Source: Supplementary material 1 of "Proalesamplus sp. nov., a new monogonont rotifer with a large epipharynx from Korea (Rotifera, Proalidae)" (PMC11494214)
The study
The authors rewetted air-dried soil from the edge of a pond on Jeju Island, Korea, and picked out the rotifers that appeared about a week later. They describe the body, digestive organs and jaws (trophi) of this soft-bodied, transparent Proales by light and electron microscopy, and sequence marker genes.

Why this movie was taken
It is the only supplementary video and supports the description of the digestive organs. It is captioned as a lateral view of the head. It shows one live, wild-collected animal in a single panel under an optical microscope (Leica DM2500). No stain or fluorescent marker is mentioned, so the green tint is not a signal. Live animals were anaesthetised with a few drops of 1% bupivacaine; how strongly this one was affected is not stated. Adult females are about 277–303 µm long in total. Frame interval, playback speed and scale bar are not given.

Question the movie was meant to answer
In a living animal seen from the side, how are the organs of the head arranged, and what course does the oesophagus take?

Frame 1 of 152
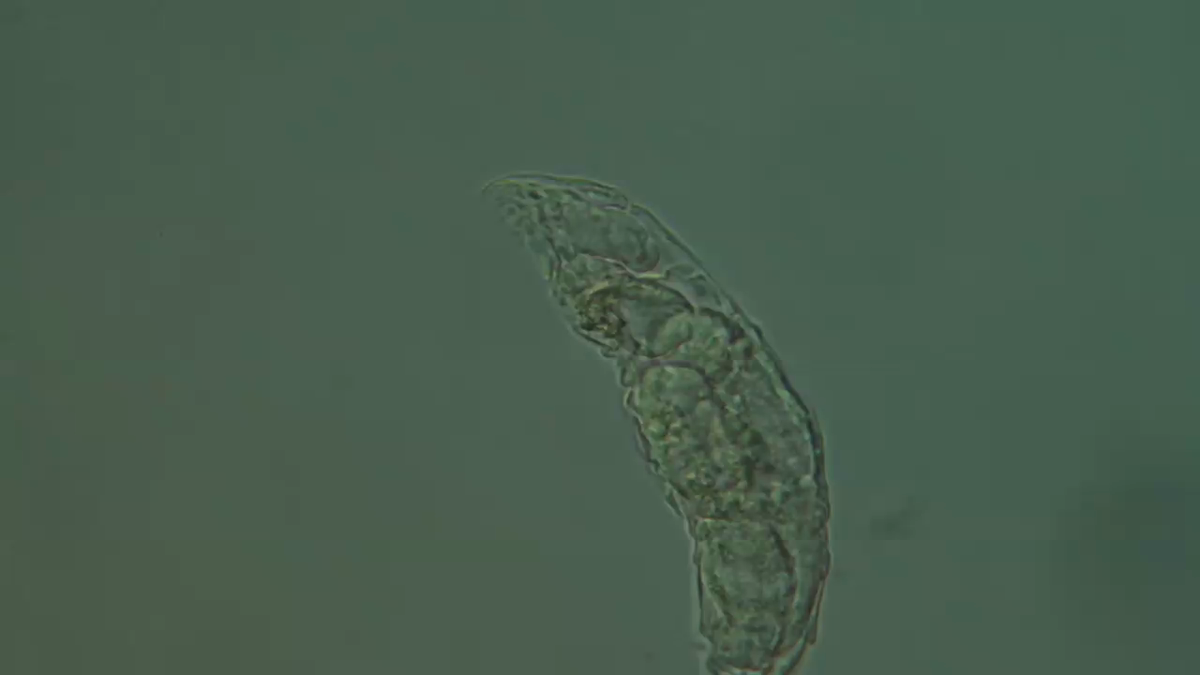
This is a living Proales, a soft-bodied rotifer whose digestive tract can be read through its transparent body wall. In rotifers generally, cilia of the corona bring food to the mouth, and the muscular pharynx, the mastax, works the hard jaws (trophi). The oesophagus then carries food to the stomach, where paired gastric glands add enzymes. Muscles pull on a flexible integument against a fluid-filled body cavity, so bending or shortening also shifts the organs. The movie asks how these parts sit in side view, and which route the oesophagus takes from mastax to stomach.

The animal is now extended and gently arched, its outer curve probably dorsal and its inner, folded side ventral, where the integument wrinkles under the bend. The pale rounded mass in the head is probably the brain. Behind and ventral to it lies the mastax, with dense, refractile material that probably includes the trophi. Rounded bodies behind the mastax could be gastric glands or anterior stomach, and the granular trunk region is probably mostly stomach, though the vitellarium may overlap it. The oesophagus cannot yet be traced with confidence; contours at the dorsal rear of the mastax are candidates. One still frame cannot show whether the cilia or jaws are working, or how deeply the anaesthetic has acted.

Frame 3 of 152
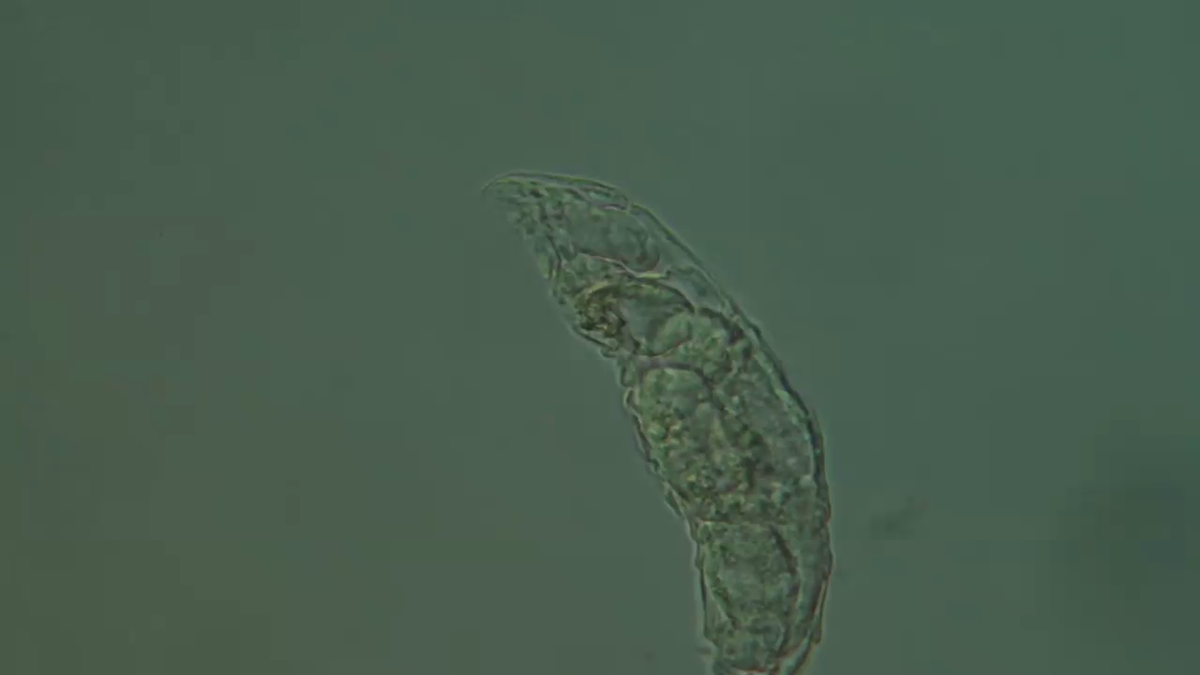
The animal begins to lengthen very slightly: the hind part of the visible trunk slides rearward and toward the convex, probably dorsal, side while head tip, brain and mastax stay in place. A faint fall in longitudinal muscle tone could do this, though the shift is near the limit of what can be read.

One thin structure does move. A fine contour just behind the brain, dorsal to the mastax, changes shape from frame to frame while the organs beside it hold theirs. A mobile wall or beating cilia would do this, which makes it the first serious candidate for the oesophagus; in many rotifers that tube is ciliated. The fine fringe along the ventral face of the head, probably the coronal cilia, also changes more than the body edge behind it, as beating would make it.

The refractile material in the mastax shows no opening or closing stroke, so there is no sign yet of chewing. With the frame interval unknown, brief stillness of the jaws cannot distinguish anaesthesia from a pause.

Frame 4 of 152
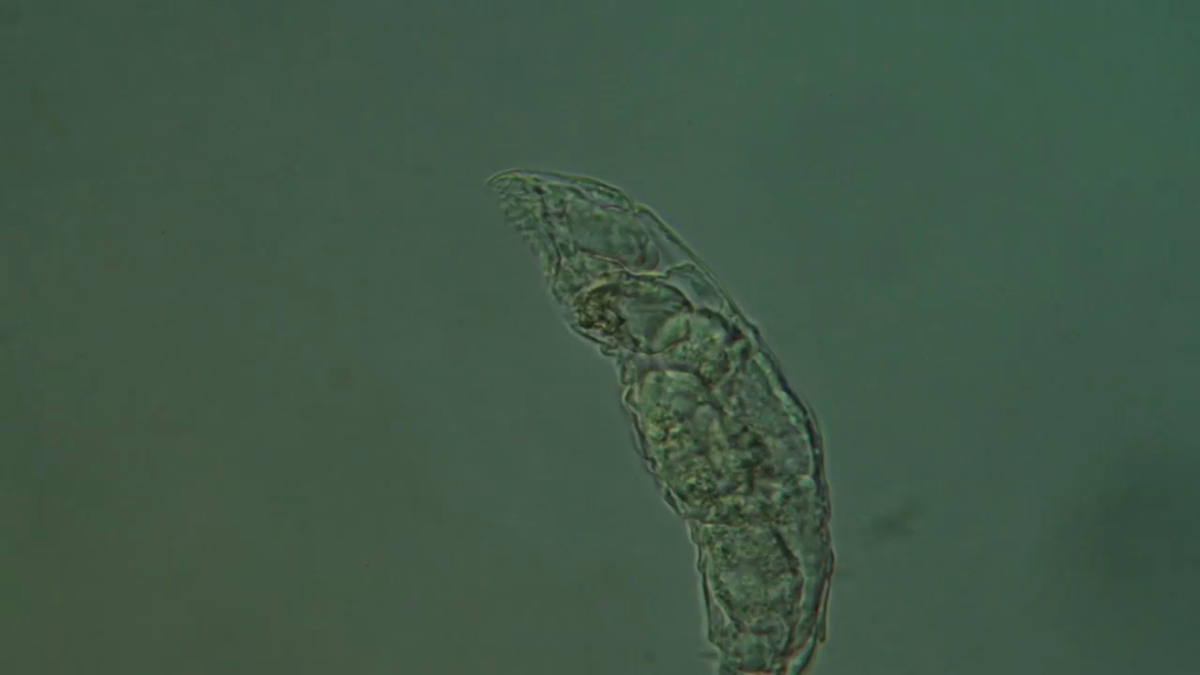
The animal lengthens a little more: head and mastax edge forward while the trunk organs slide rearward, so the gap between them grows by roughly two per cent of the visible head-to-trunk distance. Longitudinal muscles letting go slightly would produce this. The refractile material in the mastax looks darker and crisper, but its outline barely changes and the whole image changes in tone and sharpness, so this is not evidence of chewing.

A clear space, most likely fluid-filled body cavity, separates the organs from the probably dorsal integument. The thin, angled contour crosses it from just behind the brain, above the mastax, toward the granular bodies. Its shape differs again from the previous frame, but the change in sharpness prevents a firm reading of movement in this step. It could be part of the oesophageal wall, a muscle strand or a membrane.

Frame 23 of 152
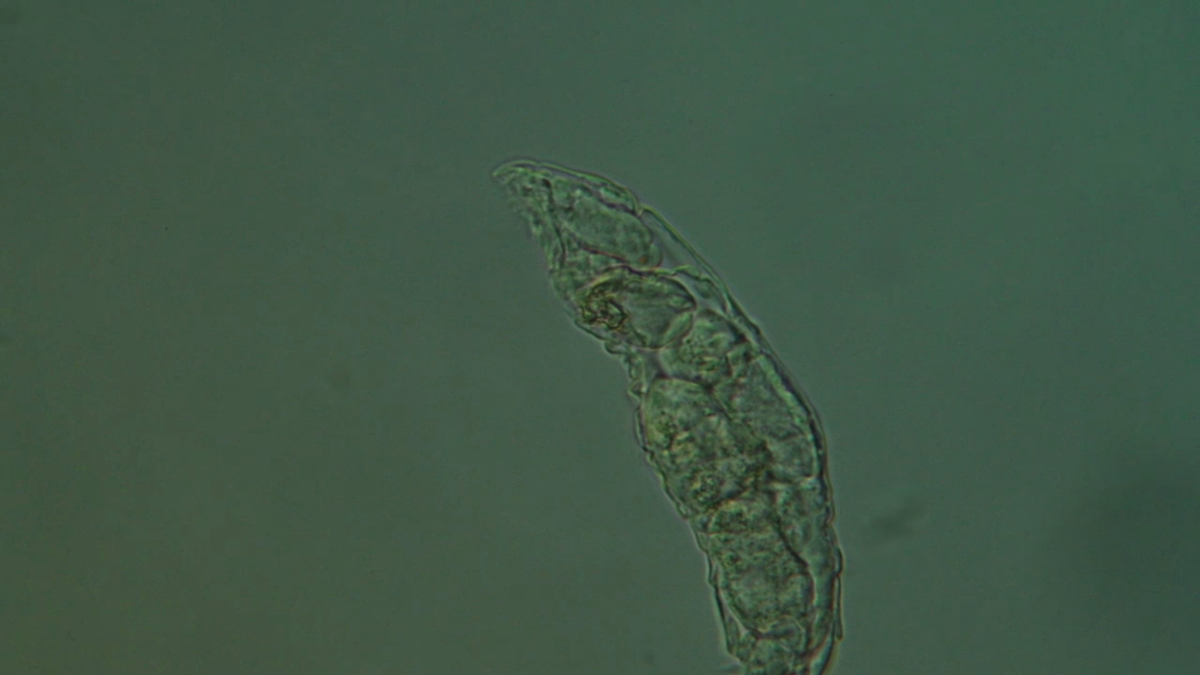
The animal slowly lengthens and opens its bend, gradually rather than in a twitch: the head edges forward while the trunk organs settle rearward and toward the convex side, by three to four per cent of the visible head-to-trunk distance. Relaxing longitudinal muscle, with body-cavity fluid transmitting the pressure, could do this.

The cilia are active although the body is nearly still. The fringe along the slanting ventral face of the head changes in almost every frame while the ventral body edge behind it does not, which fits beating coronal cilia. The contour above the mastax undulates just as continually, from behind the brain to the dorsal body wall. A passive membrane or resting muscle strand would not, so this is probably the oesophagus, stirred by cilia in its lumen or by its wall. No food particle can be followed along it.

A small pigmented spot at the rear tip of the pale rounded head mass is probably an eyespot, which supports calling that mass the brain; a cerebral eye at the rear of the brain is known in other Korean rotifers (PMC10208814). The mastax shows a fuller outline and the rounded body behind it separates more clearly, largely through focus, and the jaws make no stroke.

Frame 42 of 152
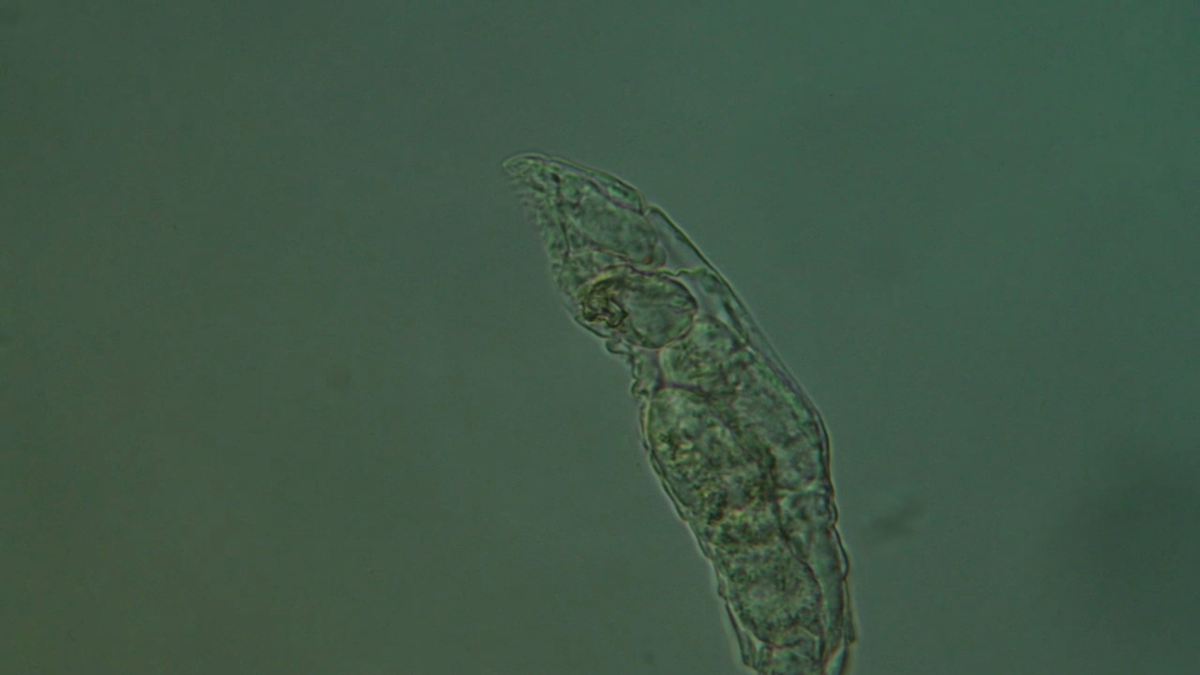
The animal lengthens slightly, most clearly at the end of the interval. The granular trunk organs slide rearward and toward the convex side while the mastax barely moves, and the head tip advances a little. The gap between mastax and trunk organs widens, so this is internal stretching and not only drift. Relaxing longitudinal muscles probably let body-cavity fluid extend the soft body, though a slight roll may add to it.

The mastax holds its rounded outline, with the refractile, probably trophi-bearing part still at its ventral front and no clear jaw stroke. The rounded body behind it looks longer and less distinct, through stretching or a change in focal plane. The coronal fringe keeps beating.

The undulating contour can now be followed over the dorsal side of the mastax, where it bends rearward toward the granular bodies. The waving spreads along this whole curved band and stops sharply at its edges, so it marks out one tube with a dorsal, arched route, as expected of the oesophagus. Cilia working inside it are the likeliest cause; rapid contractions of its wall are the alternative. Its two ends are not resolved and no food particle can be followed.

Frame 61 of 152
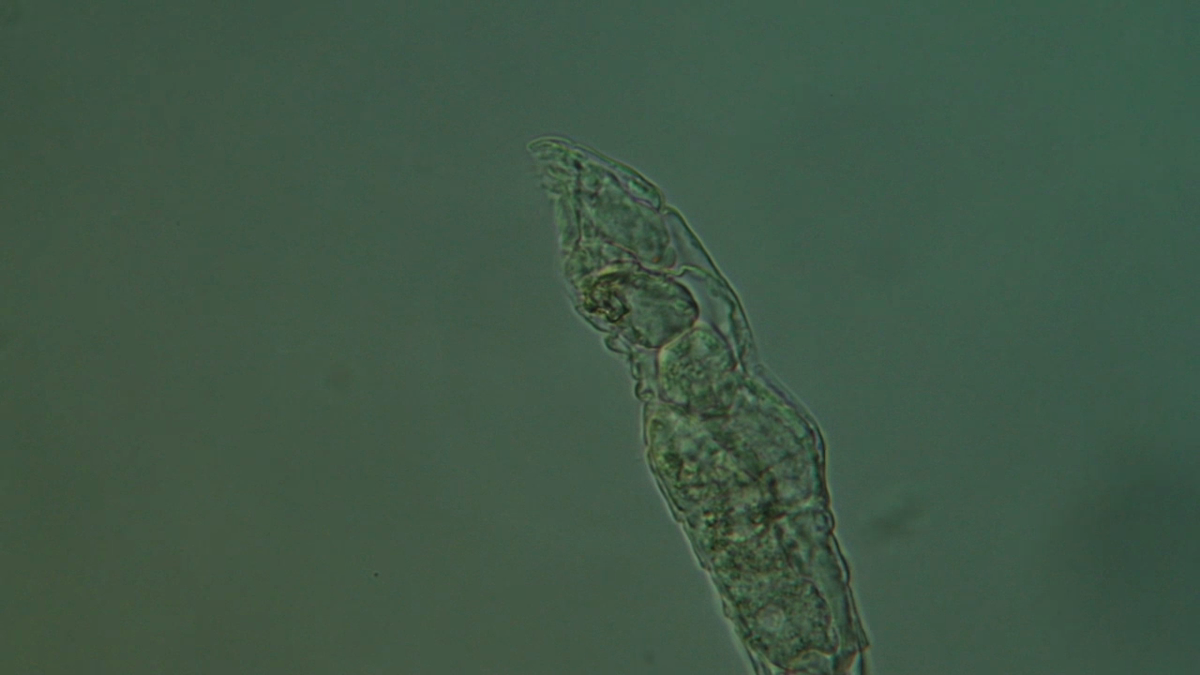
The animal straightens and stretches its front end, gradually and without a twitch; this is its strongest lengthening so far, about ten per cent of the visible head-to-trunk distance. The head turns toward the convex side, the trunk contents slide rearward, and the mastax stays almost fixed between them. A dorsal waist deepens just behind the head while the trunk behind it stays broad. Circular muscle tightening there could squeeze body-cavity fluid and lengthen the animal, although such muscles are few and mostly incomplete in rotifers (PMC4333266). The flexible integument may simply be folding at the neck as the bend opens.

The body behind the mastax becomes rounder and more sharply bounded, separate from the granular trunk mass. This fits a gastric gland, although a slight roll may be exposing it.

The undulating tube arches over the mastax, turns rearward beside a widened clear space and runs down to the waist, dorsal to that rounded body. It keeps waving as the animal stretches, so the activity is its own and not a by-product of posture. Its course toward the front of the probable stomach and its motility together make it very probably the oesophagus, though its junctions remain unresolved and no food particle can be followed. The jaws show no clear stroke.

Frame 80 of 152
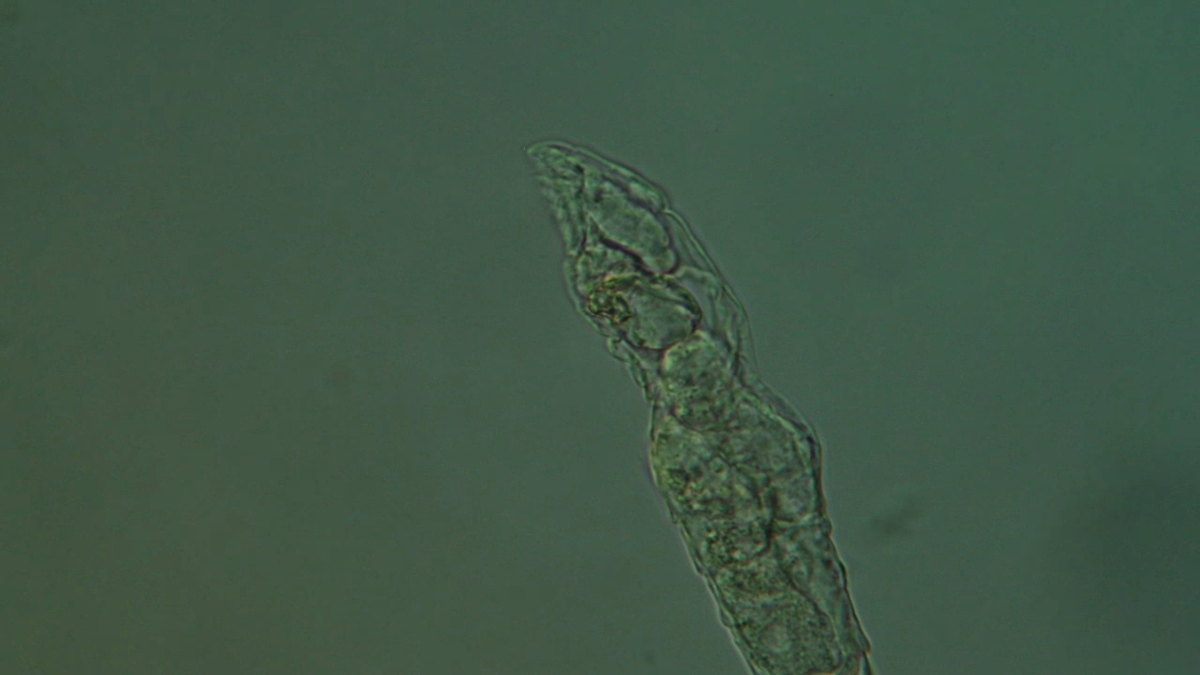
The animal goes on lengthening, at about half its previous rate: the trunk organs and the dorsal shoulder slide rearward farther than the mastax and brain, which settle back slightly together. Longitudinal muscles are probably still giving way, more slowly, and the dorsal waist persists as a held constriction or a passive fold.

A shift in focal depth also reveals different organ boundaries. The probable brain now shows a sharply bounded, sac-like outline ending just above the mastax, and its pigmented spot is fainter. In the trunk, curved and oblique borders divide the granular mass into lobes, with a clearer elongated region along the dorsal side. These are probably stomach and neighbouring organs, possibly vitellarium, rather than newly formed compartments.

The oesophagus still leaves the area between brain and mastax, arches dorsally and descends toward the waist, now as several fine lines. Its arch flattens and humps up again from frame to frame, the liveliest movement in the animal, so its cilia or wall are working throughout. Such sampling cannot show which way the waves run. The refractile mastax material changes appearance with focus, without a convincing jaw stroke or any food particle to follow.

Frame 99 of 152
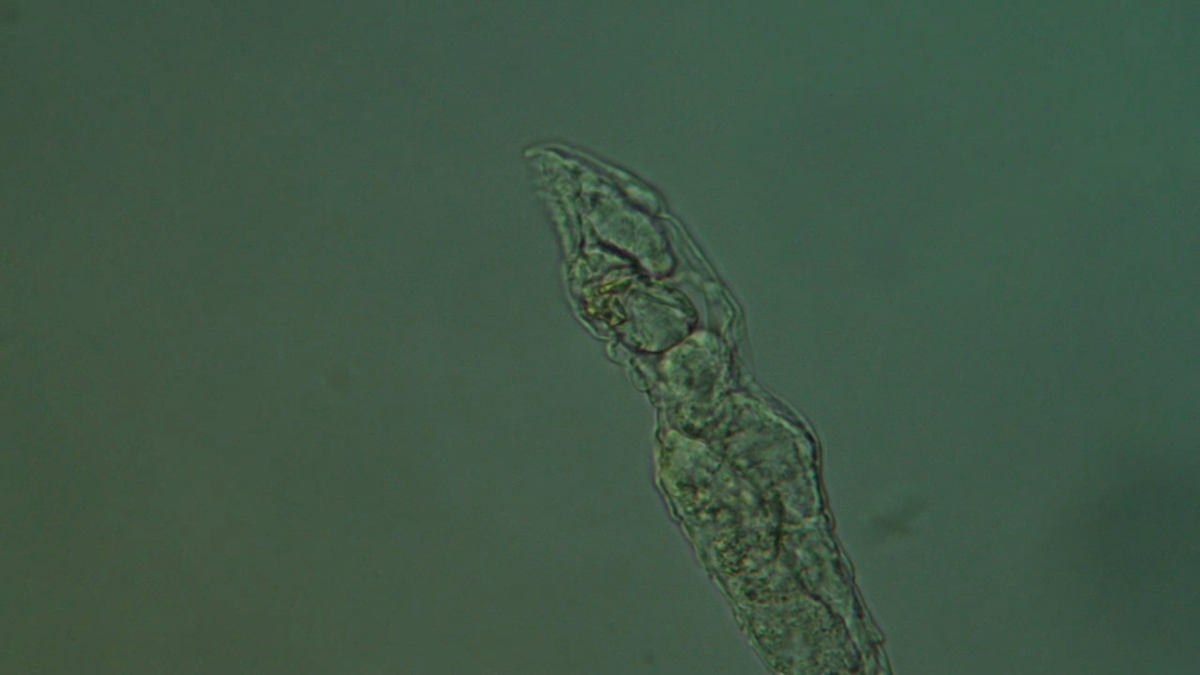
The trunk swings slowly toward the convex, probably dorsal, side, by an amount that grows toward the rear, while the head only settles back and ventrally a little. The trunk organs still slide slightly rearward of the mastax, so the last of the stretch is mixed with this gentle pivot behind the neck. Slight relaxation of the body wall could cause both; passive drift could add to the swing. The waist persists.

The mastax shows a crisp, rounded rear wall, and its ventral refractile part resolves into short rod-like or angular pieces, as expected of hard trophi. They sharpen gradually as focus shifts, without a clear stroke. The rounded body behind looks more compact and distinct from the trunk mass, still compatible with a gastric gland; focus may account for this too.

On the ventral face of the head the cilia show as tufts and sheets that regroup from frame to frame, so the corona is beating. The oesophagus looks like a narrow band with two borders, arching from the brain–mastax junction around a clear, probably fluid-filled space and descending dorsal to that rounded body. It undulates along this course, which tells strongly against a resting muscle strand, but its entry into the stomach stays hidden.

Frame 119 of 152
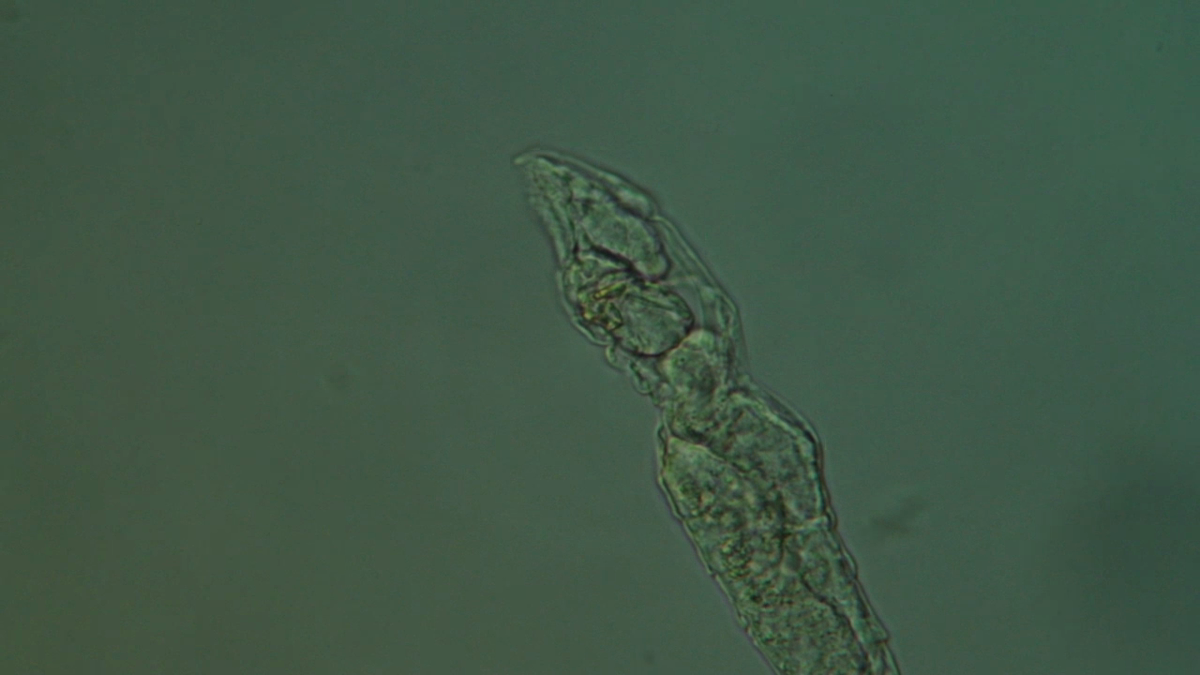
The animal has stopped lengthening and turns slowly, almost as one piece: the head tip swings slightly toward the ventral side, the trunk swings the opposite way, and the waist stays nearly still between them. Brain, mastax and the trunk organs keep their spacing, so this is neither a stretch nor a clear bend. Passive drift about a pivot, or a slight roll, explains it as well as weak muscle activity does.

The rods of the probable trophi keep their arrangement at the ventral front of the mastax without a clear stroke, so chewing remains unobserved while the coronal cilia beat on.

The oesophagus leaves the brain–mastax junction, bends sharply near the dorsal body wall and descends toward the waist. Its pale upper arch flattens and humps up again, with similar shapes returning every three or four frames, while looped contours open and close along its descending part. This quick rhythm fits cilia beating in a tube better than slow gut contraction, although a beat faster than the frame rate would appear slowed. An inner line crossing the clear space beside it stays still and so is probably a membrane or muscle strand. The stomach entry is still unresolved.

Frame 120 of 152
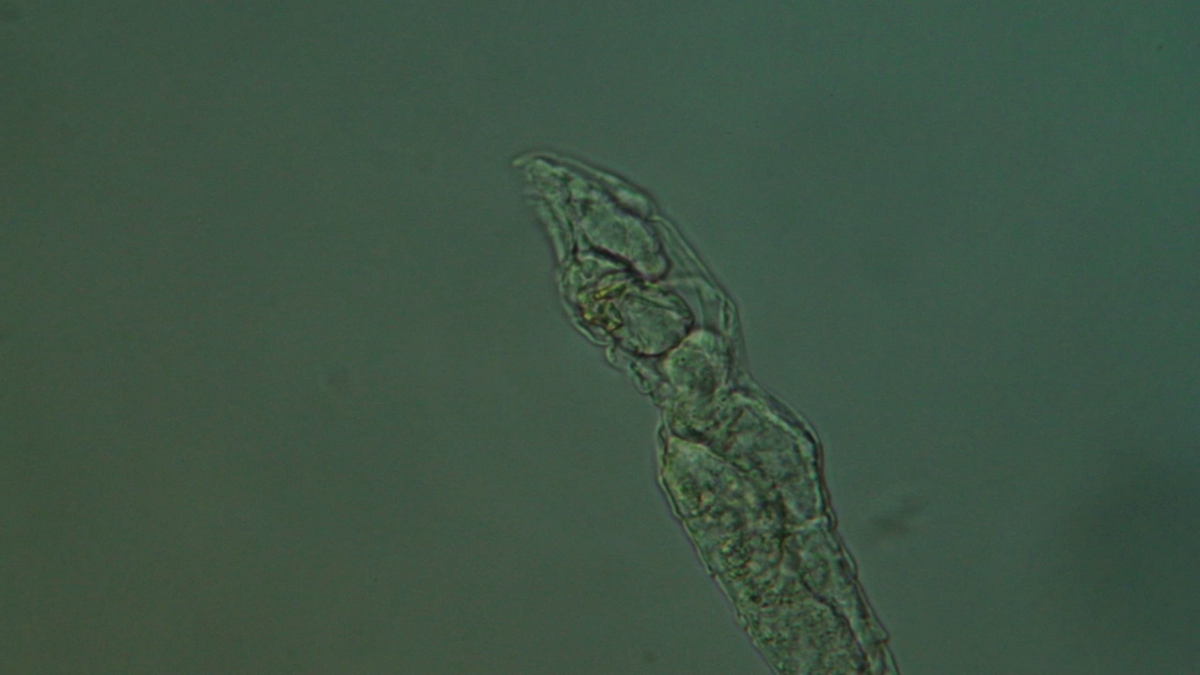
The body wall is at rest over this single-frame step: brain, mastax, rounded body behind it and trunk lobes keep their positions, and the waist is no tighter. The slow turn seen earlier has no abrupt muscle twitch within it here.

The cilia are not at rest. The fringe along the ventral face of the head is rearranged just behind the tip, more than the ventral body edge farther back, which fits the beating already seen there. The oesophagus also changes shape: its pale arch behind the brain fills out between one frame and the next, and the looped contours on its dorsal descent shift, while the mastax wall beside it stays put. Cilia in its lumen probably do this; its wall muscle could.

The probable trophi keep their arrangement, so there is still no jaw stroke. Ciliary work without chewing suggests that the anaesthetic, if it is acting, quiets muscle more than cilia, but a pause in chewing would look the same. No food particle can be followed through the tube.

